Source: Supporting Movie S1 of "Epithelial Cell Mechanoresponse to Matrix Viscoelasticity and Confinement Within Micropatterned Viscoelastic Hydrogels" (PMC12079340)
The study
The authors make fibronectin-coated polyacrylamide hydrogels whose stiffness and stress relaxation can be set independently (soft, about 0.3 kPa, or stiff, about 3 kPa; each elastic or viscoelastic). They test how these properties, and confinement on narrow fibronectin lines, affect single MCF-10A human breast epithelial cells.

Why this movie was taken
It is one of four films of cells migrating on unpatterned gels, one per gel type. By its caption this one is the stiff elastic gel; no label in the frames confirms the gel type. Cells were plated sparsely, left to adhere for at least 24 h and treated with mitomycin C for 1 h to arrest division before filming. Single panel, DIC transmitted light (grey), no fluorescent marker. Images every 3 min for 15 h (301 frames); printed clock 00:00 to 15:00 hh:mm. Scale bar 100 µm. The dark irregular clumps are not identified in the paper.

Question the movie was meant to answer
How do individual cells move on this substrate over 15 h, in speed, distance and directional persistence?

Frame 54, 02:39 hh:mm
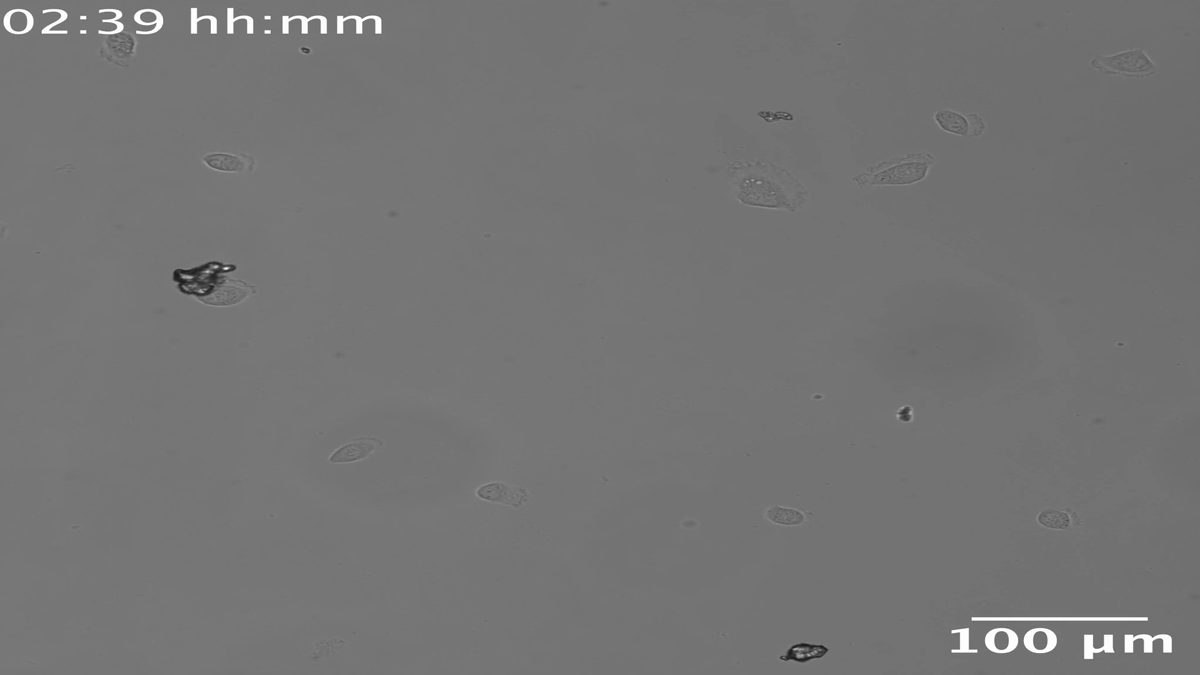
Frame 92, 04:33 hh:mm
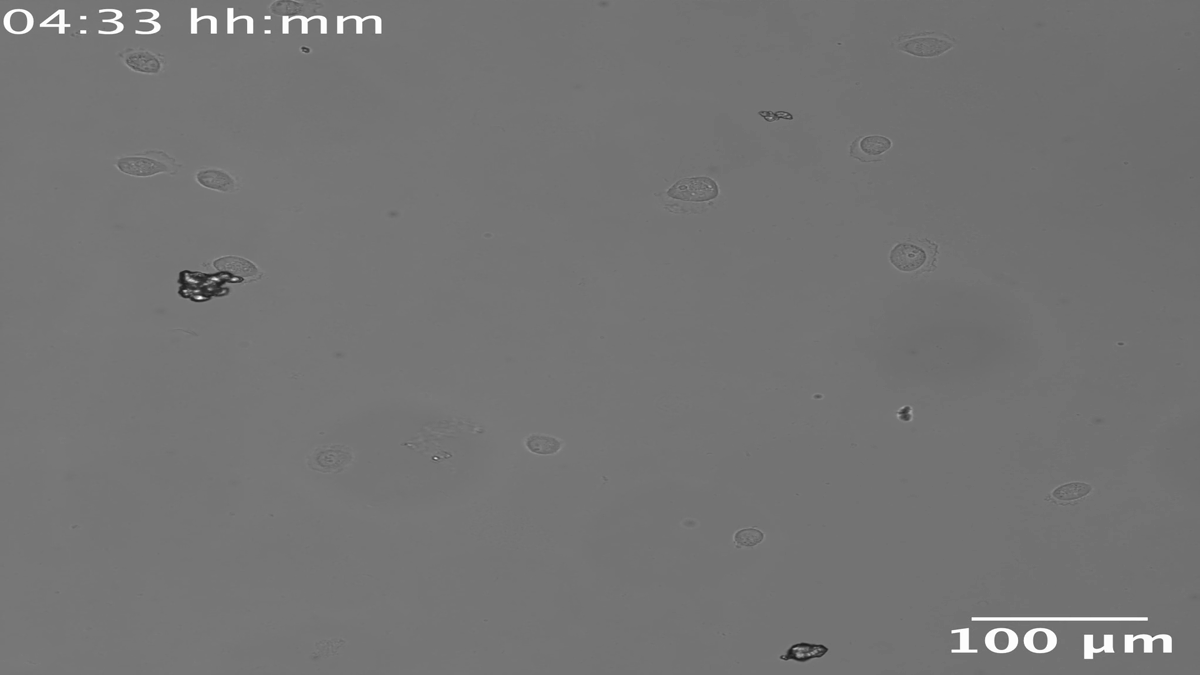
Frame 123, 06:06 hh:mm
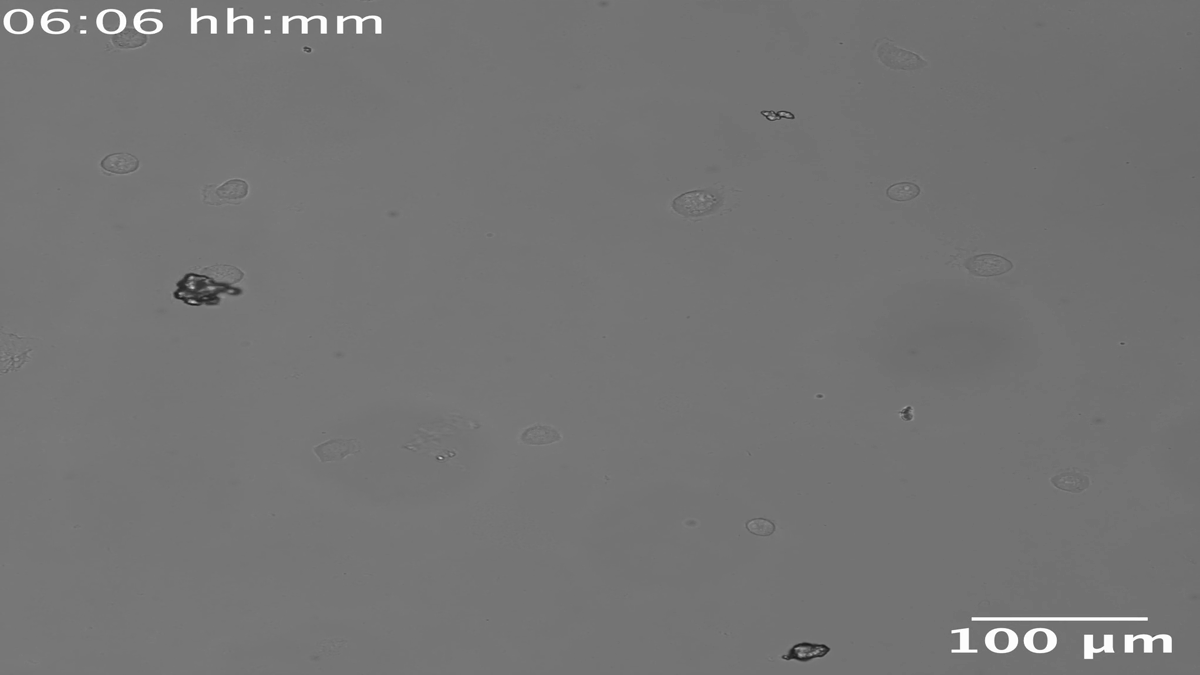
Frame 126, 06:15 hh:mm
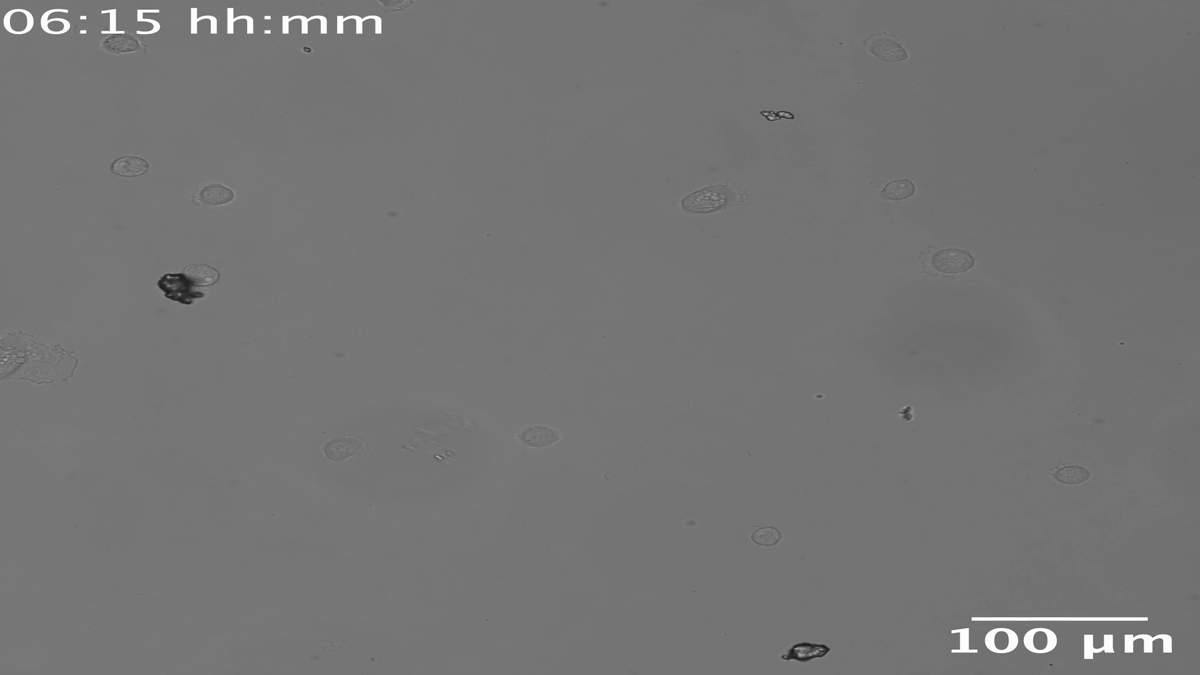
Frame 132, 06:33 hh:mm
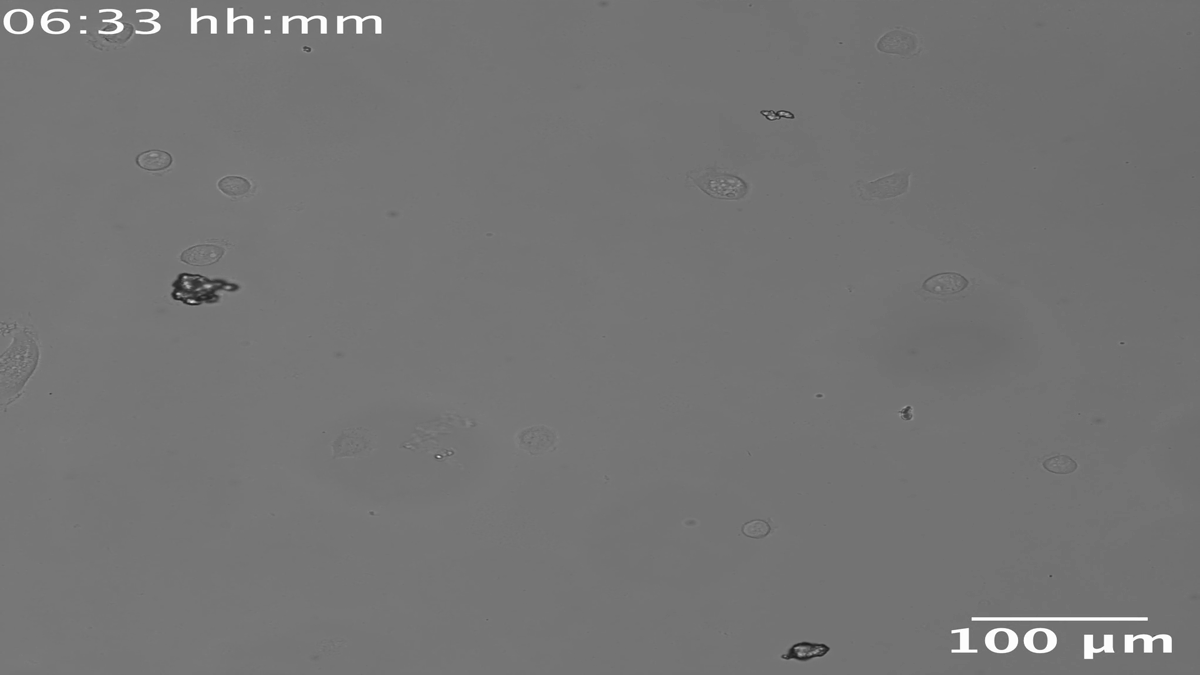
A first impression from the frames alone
Cells stay active but keep to a home territory, as if revisiting ground they have already crossed. Seen: the clump's cell loops repeatedly and ends within a few tens of µm of the clump for over 12 h, often with a visible gap and no movement of the clump, which argues against a firm tether. Other cells with no clump nearby also remain in small territories while still moving. So the homing may not be about the clump. Established: in other epithelia, cells can deposit matrix that changes their later movement. Inference: secreted fibronectin or laminin footprints could trap a cell on its own trail. A rotating front alone, or random turning, could also give confinement.

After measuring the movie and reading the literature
Cells slow down and circle in small territories
In this film most breast epithelial cells travel far at first and then turn in loops within small areas; looping accounts for most of their return to old ground, and a small remainder cannot be assigned to memory or to anything else.

The first reader saw active cells keeping to home territories and asked whether they are trapped on their own trail. The territories are real in most cells. Whether a trail helps hold them cannot be told: no matrix was stained, and no second cell was tested on used ground.

Ten cells were tracked, nine of them through the last 10 h. Early on, five of seven get 78-143 µm from their start within 5 h. Later, six of nine have a long-lag MSD exponent below 0.5, and seven have a radius of gyration below 18 µm. One mid-right cell keeps no home. Activity is not constant: five of six cells seen at both ends slow down, while one loops at full speed throughout. The clump is not a fixed landmark. It shifted 22 µm in 30 min early on and rocked until about frame 160, and its cell stays near contact with it. Cells away from it settle as tightly.

Is looping enough? Velocity autocorrelation turns negative in nine of nine cells, and simple persistent walks spread too far in eight of nine. I fitted each cell with a memoryless rotator that sometimes reverses, using only its first 60 min of autocorrelation. No cell then differs significantly (0 of 9; the low cell is at 0.050). But all nine lie on the same side: territories average 0.80 of the prediction, while memoryless controls gave 1.1 and circling with weak homing 0.87. A less suitable model, which fitted five cells badly, left larger excesses, and block surrogates leave excess revisiting in three of nine cells at 60 min and two at 120. Turning toward old ground shows no excess, 0.57 against 0.59, but that test cannot detect weak homing added to circling.

So looping explains most of the residence, and a small consistent remainder is open. Weak memory could give it; so could slowing or a nearly anchored cell body, which my steady-rate fits ignore. What drives the turning is untested; front and tail swinging was seen closely in one cell.

In the sister films, one of four soft elastic cells settles, none of three long soft viscoelastic tracks does, and stiff viscoelastic cells barely move. One field per gel supports no claim about mechanics.

The paper analyses 5 h and only cells moving more than three cell bodies, and plots MSD to about 150 min; I found no account of this late phase. Footprint confinement is published for MDCK and Caco2 (PMC8257581), and re-orientation phases for MCF-10A (PMC2835765). What remains new is one film's case.

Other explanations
1) Footprint memory on top of looping (about 20%). For: the small excess residence in 9 of 9 cells lies near circling plus weak homing (0.80 against 0.87). Against: no cell significant alone; no excess turning toward old ground (0.57; circling with or without weak homing both 0.59, so this test cannot separate them); most cells slow on used ground, whereas conditioned ground raised speed in PMC8257581; no stain.
2) Declining health or anchoring of the cell body, with the rates changing over time (about 20%). For: 5 of 6 cells slow; area falls in most; the slowest cells need 2-4 µm of shape noise to fit, so some 'movement' may be edge activity about a nearly fixed body. It could also give the 9 of 9 excess, because my fits assume steady rates. Against: mid7 stays fast. No condition isolates it.
3) Clump tether (about 5% as a general cause; open for that cell). For: early joint movement and a 25-41 µm distance. Against: the low and UL cells settle as tightly with no tracked contact with the clump.
4) Artefact: drift, stretch and swap tested and not responsible.

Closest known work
PMC8257581 (opened, by passages), the nearest: MDCK and Caco2, less clearly RPE1, leave footprints that bias them to visited ground, with 2D subdiffusion and ageing; mitomycin C also used. Same: epithelial cells staying on crossed ground and spreading less with time. Differs: conditioned substrates gave them a test; this film has none, and looping explains most of the effect. Left as new: only a case in MCF-10A on polyacrylamide, one field, with 27-150 min loops in the fits.
PMC2835765 (opened, by passages): MCF-10A on plastic alternate directional and re-orientation phases. Same line and local turning; no hours-long looping residence in the passages read.
PMC12392504 (abstract only): MCF10A settle in one basin of an imposed pattern. PMC5507264 (abstract only): anomalous diffusion in MDCK.

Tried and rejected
Persistent walk: rejected in 8 of 9 cells. One-handed constant turning: too loose late in most cells shown (output cut off). Strong homing without circling: rejection in 96% of simulations, more than in the cells (2 of 9). Drifting-turn-rate fit: poor for five cells, replaced. Turn-toward-old-ground test: no excess but little power. Clump as general cause: rejected. First segmentation gave no output.

